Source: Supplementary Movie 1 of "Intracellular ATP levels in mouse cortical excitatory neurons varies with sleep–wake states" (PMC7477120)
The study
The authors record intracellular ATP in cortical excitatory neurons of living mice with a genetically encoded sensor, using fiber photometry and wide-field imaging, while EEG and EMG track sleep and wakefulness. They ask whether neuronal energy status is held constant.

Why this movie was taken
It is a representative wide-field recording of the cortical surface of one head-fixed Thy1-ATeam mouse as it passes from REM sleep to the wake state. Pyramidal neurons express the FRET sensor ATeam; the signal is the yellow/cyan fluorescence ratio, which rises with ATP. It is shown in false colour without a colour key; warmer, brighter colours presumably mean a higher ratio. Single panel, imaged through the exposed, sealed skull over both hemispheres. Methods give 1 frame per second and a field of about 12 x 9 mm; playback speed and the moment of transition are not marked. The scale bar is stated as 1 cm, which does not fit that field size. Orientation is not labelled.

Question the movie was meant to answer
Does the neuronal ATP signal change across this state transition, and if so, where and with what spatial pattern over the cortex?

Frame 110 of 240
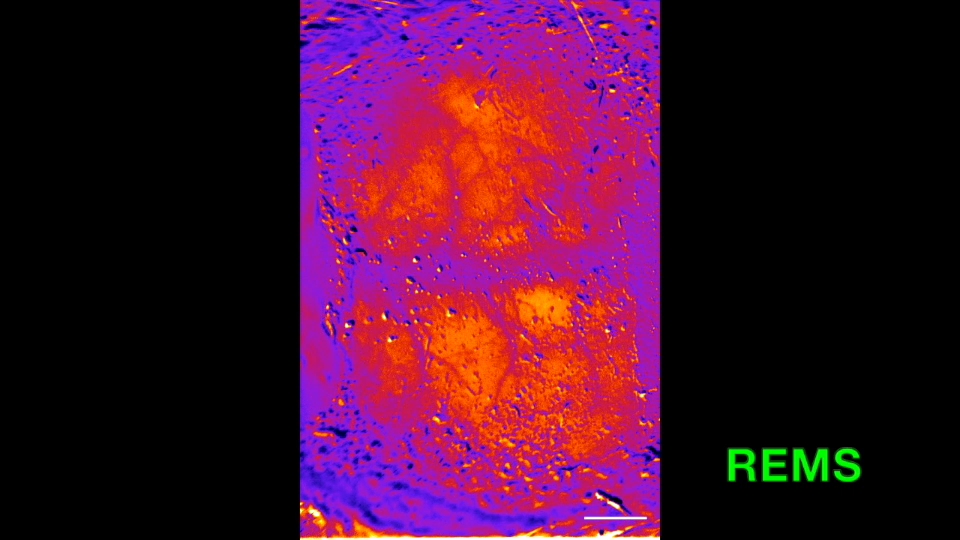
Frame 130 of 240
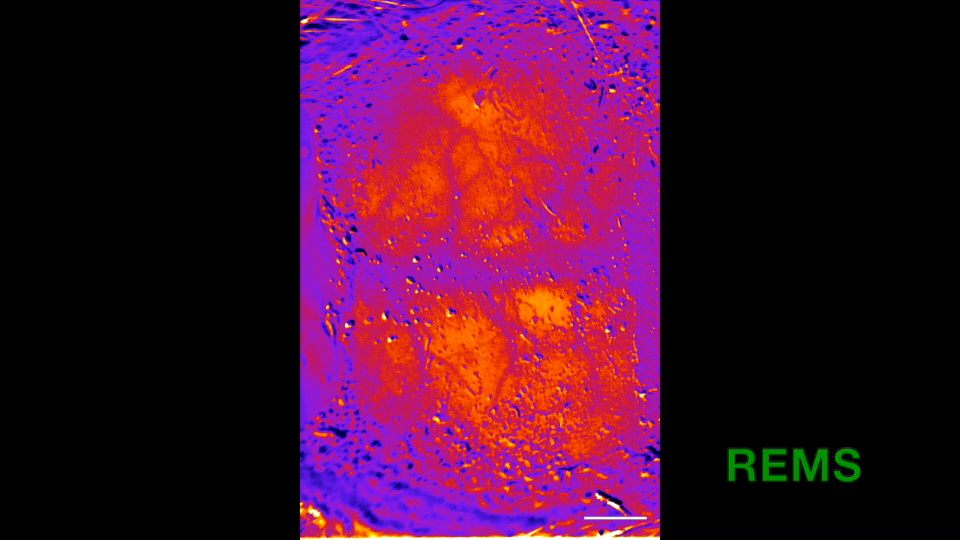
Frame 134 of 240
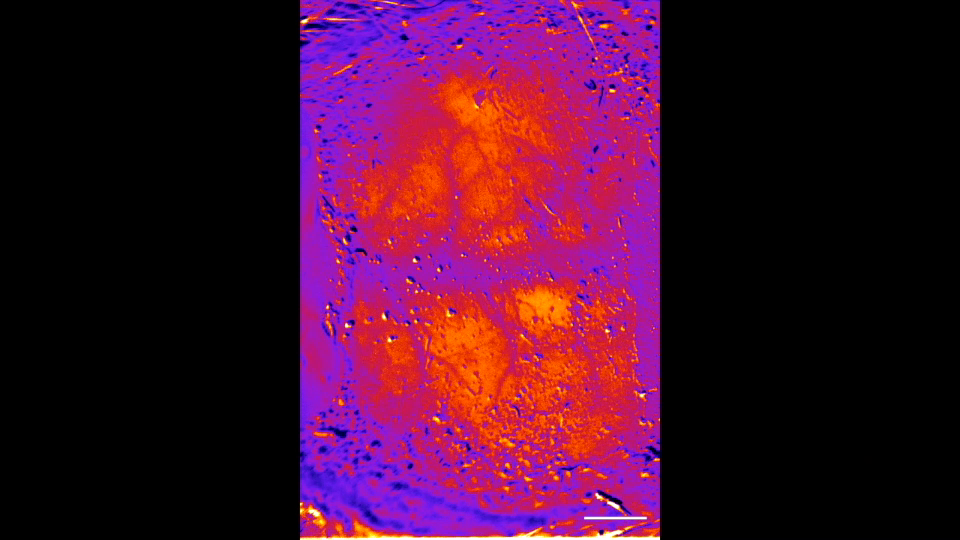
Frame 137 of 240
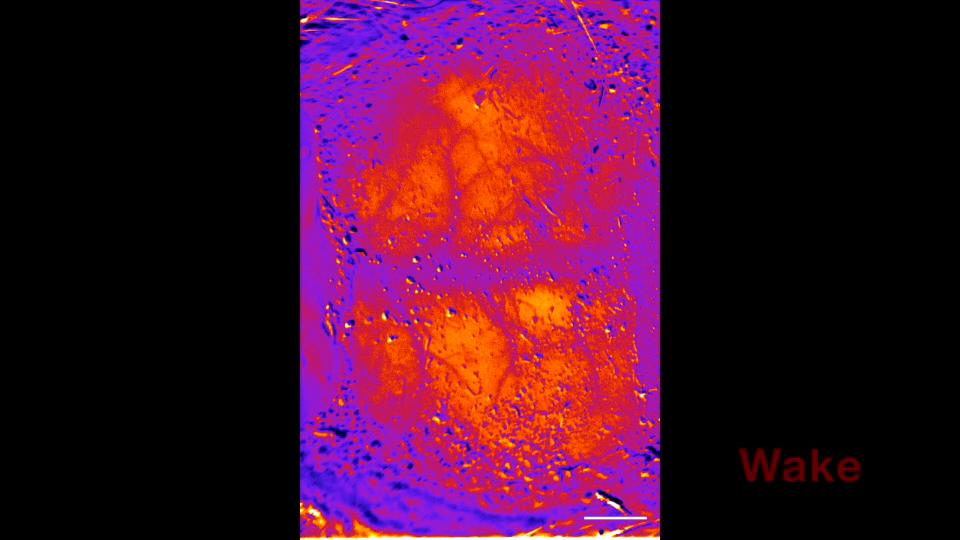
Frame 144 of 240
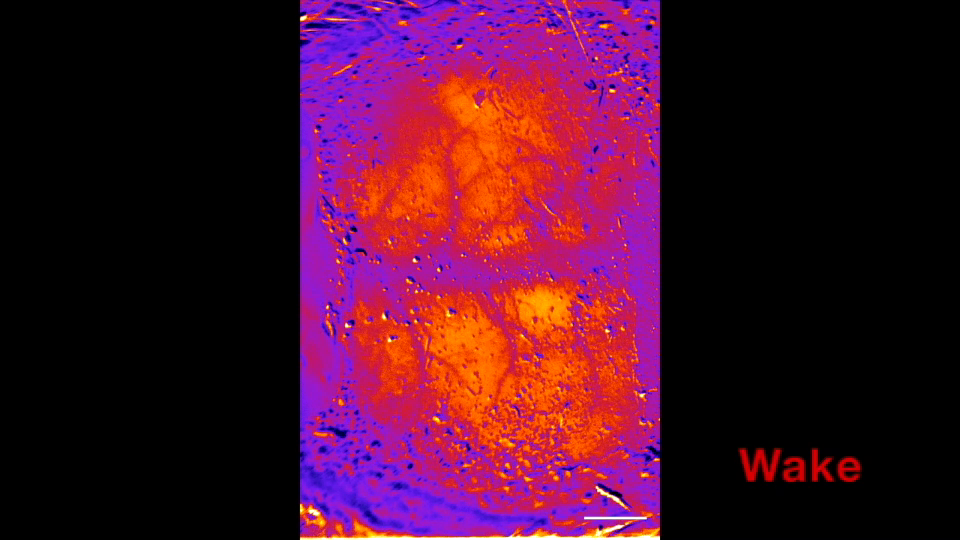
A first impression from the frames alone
The cortex that loses most ATP signal in late REM is also the last to recover on waking. Seen: from about frame 110 to 130 the ratio slides mainly at the patch's end, including the patch, with little loss at the opposite end. The same end then lags after frame 134. Inference: one regional property may set both behaviours, such as a heavier REM pumping load that takes longer to ease, or a weaker fuel or blood supply. Other work reports that retrosplenial and visual cortex are relatively most active in REM (PMC9653484), but orientation is not labelled, so that match is a guess. The pairing would separate regional energy demand from a purely global arousal signal.

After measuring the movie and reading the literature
Back of cortex regains ATP signal last
In both recordings of a mouse leaving REM sleep, probably the same animal, the ATP signal rises three to five frames later near the midline at the back of the cortex than at the front, but the places that lost most signal just before are not the ones that lag.

Tests that are missing or failed come first. The proposed link, that cortex losing most ATP signal late in REM recovers last, fails in 0 of 2 REM exits. Blood and pH correction, calcium, and more animals cannot be had from these movies, so cause is untested.

Fig. 4a shows that the patch's end is posterior. I turned the false colour back into an index and measured it.

The late-REM loss is present in movie 1: the back of both hemispheres falls about 2 units while the front rises about 2. But the back was equally low earlier in REM, and the swing is no larger than others. Movie 2 shows no extra posterior loss before its REM exit.

The recovery lag is present in 2 of 2 exits. In movie 1 the front reaches half its rise at frame 138.4, posterolateral cortex at 140.5 and posteromedial cortex at 143.2, with the same order in each hemisphere. In movie 2 the frames are 90.3, 91.3 and 93.2. The two movies match at 0.89, so they are probably one mouse. The gap in movie 1 is largest at half-rise and shrinks to 1.4-3.3 frames at 70%, so it concerns mainly the first fast phase.

The two do not go together. Across tiles, late loss against delay is -0.22 in movie 1 and about zero in movie 2, neither beyond what smooth random maps give, and inside posterior cortex the sign turns positive. Posterolateral tissue lost more but recovered sooner.

An alternative link, earlier or longer loss through REM with later recovery, is only suggestive: in movie 1 it passes within posterior cortex (-0.74, p 0.008) but not over the whole cortex (p 0.06-0.13); in movie 2 it is marginal (p 0.04); movie 3 shows no order of falling.

The source paper calls the changes synchronous. Its Fig. 4e traces, by eye, show a more gradual left-posterior rise without comment; Supplementary Fig. 6 has no regions. A 2026 paper already reports larger ATP loss in retrosplenial and visual cortex in REM, and a blood-volume rise that starts in retrosplenial cortex, but says corrected ATP returns immediately on waking. What remains is a recovery order, posteromedial last.

The ratio here is uncorrected, and REM blood volume collapses on waking. I rate the lag as a real optical signal in this animal at 85%, and as mainly ATP at 40%. The deciding test is direct-YFP-corrected recovery time mapped over many exits in several mice.

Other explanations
1) First reader: one regional property sets both late-REM loss and delay. For: coarse front-back coincidence in movie 1. Against: 0 of 2 exits by tile map, sign reversed inside posterior cortex, late loss within ordinary REM swings. About 5%. 
2) Haemoglobin and pH in an uncorrected Y/C ratio. For: REM blood volume collapses within seconds of waking (PMC7758068); blood volume and pH alter such sensors (PMC13408869; sensor pH dependence, source Supplementary Fig. 1); the RSC-first pattern is known for blood volume; the midline ROI is also late (143.1). Against: dark, vessel-like pixels lag no more than tissue (141.7 v 141.4, weak because of light scatter); a REM ATP drop survives correction in other work. Main cause about 45%. 
3) A fast arousal or movement transient strongest at front and side makes those regions look early. For: sharp spikes at frames 137-141, and the lag shrinks at the 70% level. Against: posteromedial 10% crossing is 2 frames later and movie 2 repeats the order. Contributes, about 40%. 
4) Display scale, colour inversion, compression. Against: fractional delay does not follow base index (rho -0.05); 30-frame compression jumps do not coincide. About 5%.

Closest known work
Nearest: PMC13408869 (opened; 2026): wide-field Thy1-ATeam with direct-YFP correction, 26 episodes from 3 mice. Same: ATP drop in REM largest in RSC and V1, smallest in anterior motor cortex; REM blood-volume rise begins in RSC and reaches the front about 15 s later. Differs: its timing map is blood volume at REM entry; it says ATP returns immediately on waking; I found no regional map of recovery time in the parts read. PMC9653484 (opened by keyword): REM calcium activity dominated by occipital/RSC cortex; not ATP. PMC7758068 (opened by keyword): REM blood volume reverses within seconds of waking; no cortex-wide map. Source: PMC7477120. Left as new: only the order of optical recovery at REM exit, posteromedial last, in what is probably one mouse.

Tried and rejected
Against my reading or null: late loss as predictor of delay, 0 of 2 exits; slow decline and full REM loss over all tiles not beyond smooth random maps (p 0.13, 0.06), full loss in posterior p 0.40; earlier raw correlations of full loss (-0.60, -0.68) shared a baseline window with delay and fell to -0.56 when separated; movie 2 fall-versus-rise p 0.04, weaker by half-rise area (x against delay 0.38; the front-most columns have area delays near the back's) and within posterior -0.29; lag shrinks at 70%; vessel versus tissue no difference; movie 3 no order. REM upswings: posteromedial responds less or equally, no lag test possible. Brightness (-0.05) and amplitude (0.23) do not explain delay. Noise intervals describe one event each, not animals; the smooth-map null depends on a chosen smoothness. Not runnable here: blood/pH correction, more mice, calcium.

